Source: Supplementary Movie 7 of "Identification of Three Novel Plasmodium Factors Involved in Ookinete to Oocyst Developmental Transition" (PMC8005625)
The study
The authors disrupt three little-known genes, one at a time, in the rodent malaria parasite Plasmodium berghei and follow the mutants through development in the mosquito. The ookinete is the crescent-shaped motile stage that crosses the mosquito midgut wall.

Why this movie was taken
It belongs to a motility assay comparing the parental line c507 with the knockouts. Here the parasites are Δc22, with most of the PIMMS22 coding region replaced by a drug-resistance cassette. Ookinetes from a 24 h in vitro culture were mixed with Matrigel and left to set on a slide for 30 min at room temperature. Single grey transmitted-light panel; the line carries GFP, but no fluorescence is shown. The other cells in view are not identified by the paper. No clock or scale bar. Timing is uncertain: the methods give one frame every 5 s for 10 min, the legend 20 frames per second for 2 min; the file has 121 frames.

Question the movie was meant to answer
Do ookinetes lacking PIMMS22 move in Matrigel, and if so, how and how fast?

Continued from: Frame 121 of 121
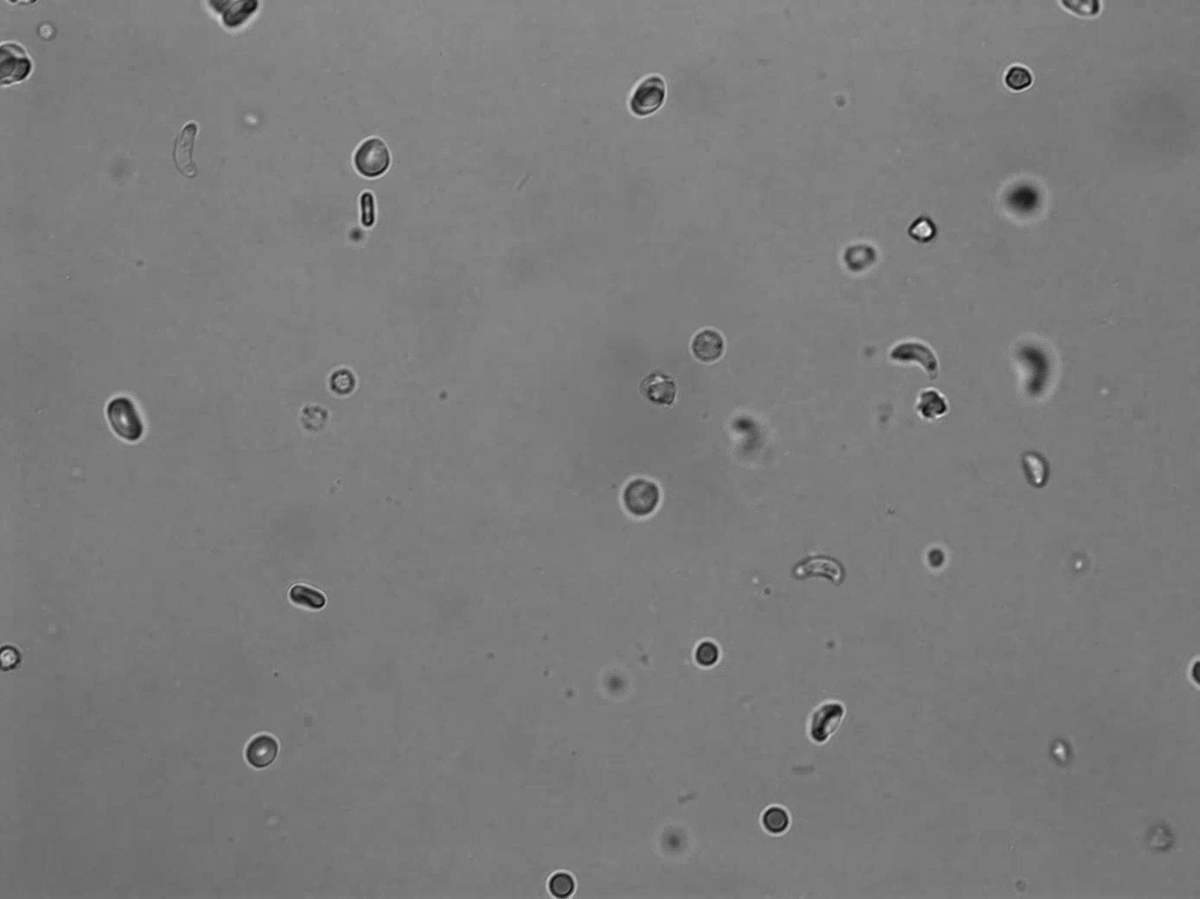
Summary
Ookinetes lacking intact PIMMS22 are already elongated and curved at the start, and at least six remain motile through most of about 10 min (at 5 s per frame). In ookinetes generally, secreted adhesins are pulled rearward by an actin-myosin motor beneath the membrane, while microtubules help hold the crescent shape. By 1 min one mutant has slid most of the way past a dark cell, and by about 1.3 min it is clear of it. From about 2 to 4.5 min the mutants repeatedly reverse or straighten their curvature while advancing, as expected of a fixed crescent rolling along a corkscrew path. Between about 5 and 9 min, several shrink to spots and reopen as crescents, which suggests travel in depth. One leaves the field by about 7.7 min, and others still glide at 10 min. Most other cells share only a slow drift of about a seventh of an ookinete length over the whole movie; some tilt in place, and a few round cells shift on their own.

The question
The movie answers partly. It clearly shows that ookinetes without intact PIMMS22 move: frames 1–24 show one leaving its neighbour, frames 39–93 show the one beside the large round cell crossing out of view, and frames 93–121 show continued travel near nearly stationary cells. The mode is gliding with turning, probably corkscrew (frames 24–39, 85–107), though one transmitted-light plane cannot prove a helix. Most estimates were 4–7 µm/min, with extremes near 4 and 10, assuming 5 s per frame and typical body length; movement in depth makes them uncertain. Reported normal speeds in Matrigel are about 6–10 µm/min (PMC4286792, PMC3402405). Roughly measured, a few c507 ookinetes cover 0.3–0.6 body length per minute and the Δc22 ones 0.3–0.5, assuming the same frame interval. A gross slowing therefore looks unlikely, but equality needs measurements from many cells of both lines.

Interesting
First, one passage (frames 39–48) shows a neck staying nearly fixed while the lead ookinete's body feeds through. It may be squeezing through a pore in the gel, although rolling could mimic a neck. A later narrow part of the same cell (frames 75–85) travels with its dark spot and tail, so it is only the tapered rear. Constrictions are known in migrating ookinetes and become drastic when the pellicle is weakened (PMC3402405). I am moderately sure of the single passage. Volumetric imaging of the GFP with fluorescent matrix, in mutant and parental lines, would test it.

Second, round cells sometimes travel alone: one joins its neighbour (frames 33–39), then leaves it and rolls nearly three diameters (frames 93–107) before almost stopping, and a pale one shifts between frames 33 and 49. Many round cells do the same in the c507 movie, so it is not caused by losing PIMMS22. They could be pushed by hidden ookinetes, be carried through loosely set gel, or be unelongated but motile parasites. I am sure that they move but unsure why. GFP and a red-cell surface stain, imaged in depth, would separate these.

Third, the large round cell narrows in profile as its neighbouring ookinete departs (frames 39–93). The parasite may have tugged or tilted it, but another cell tilts without a visible ookinete, so confidence is low. Tracking embedded beads around gliding and motor-inhibited parasites would test force transmission.

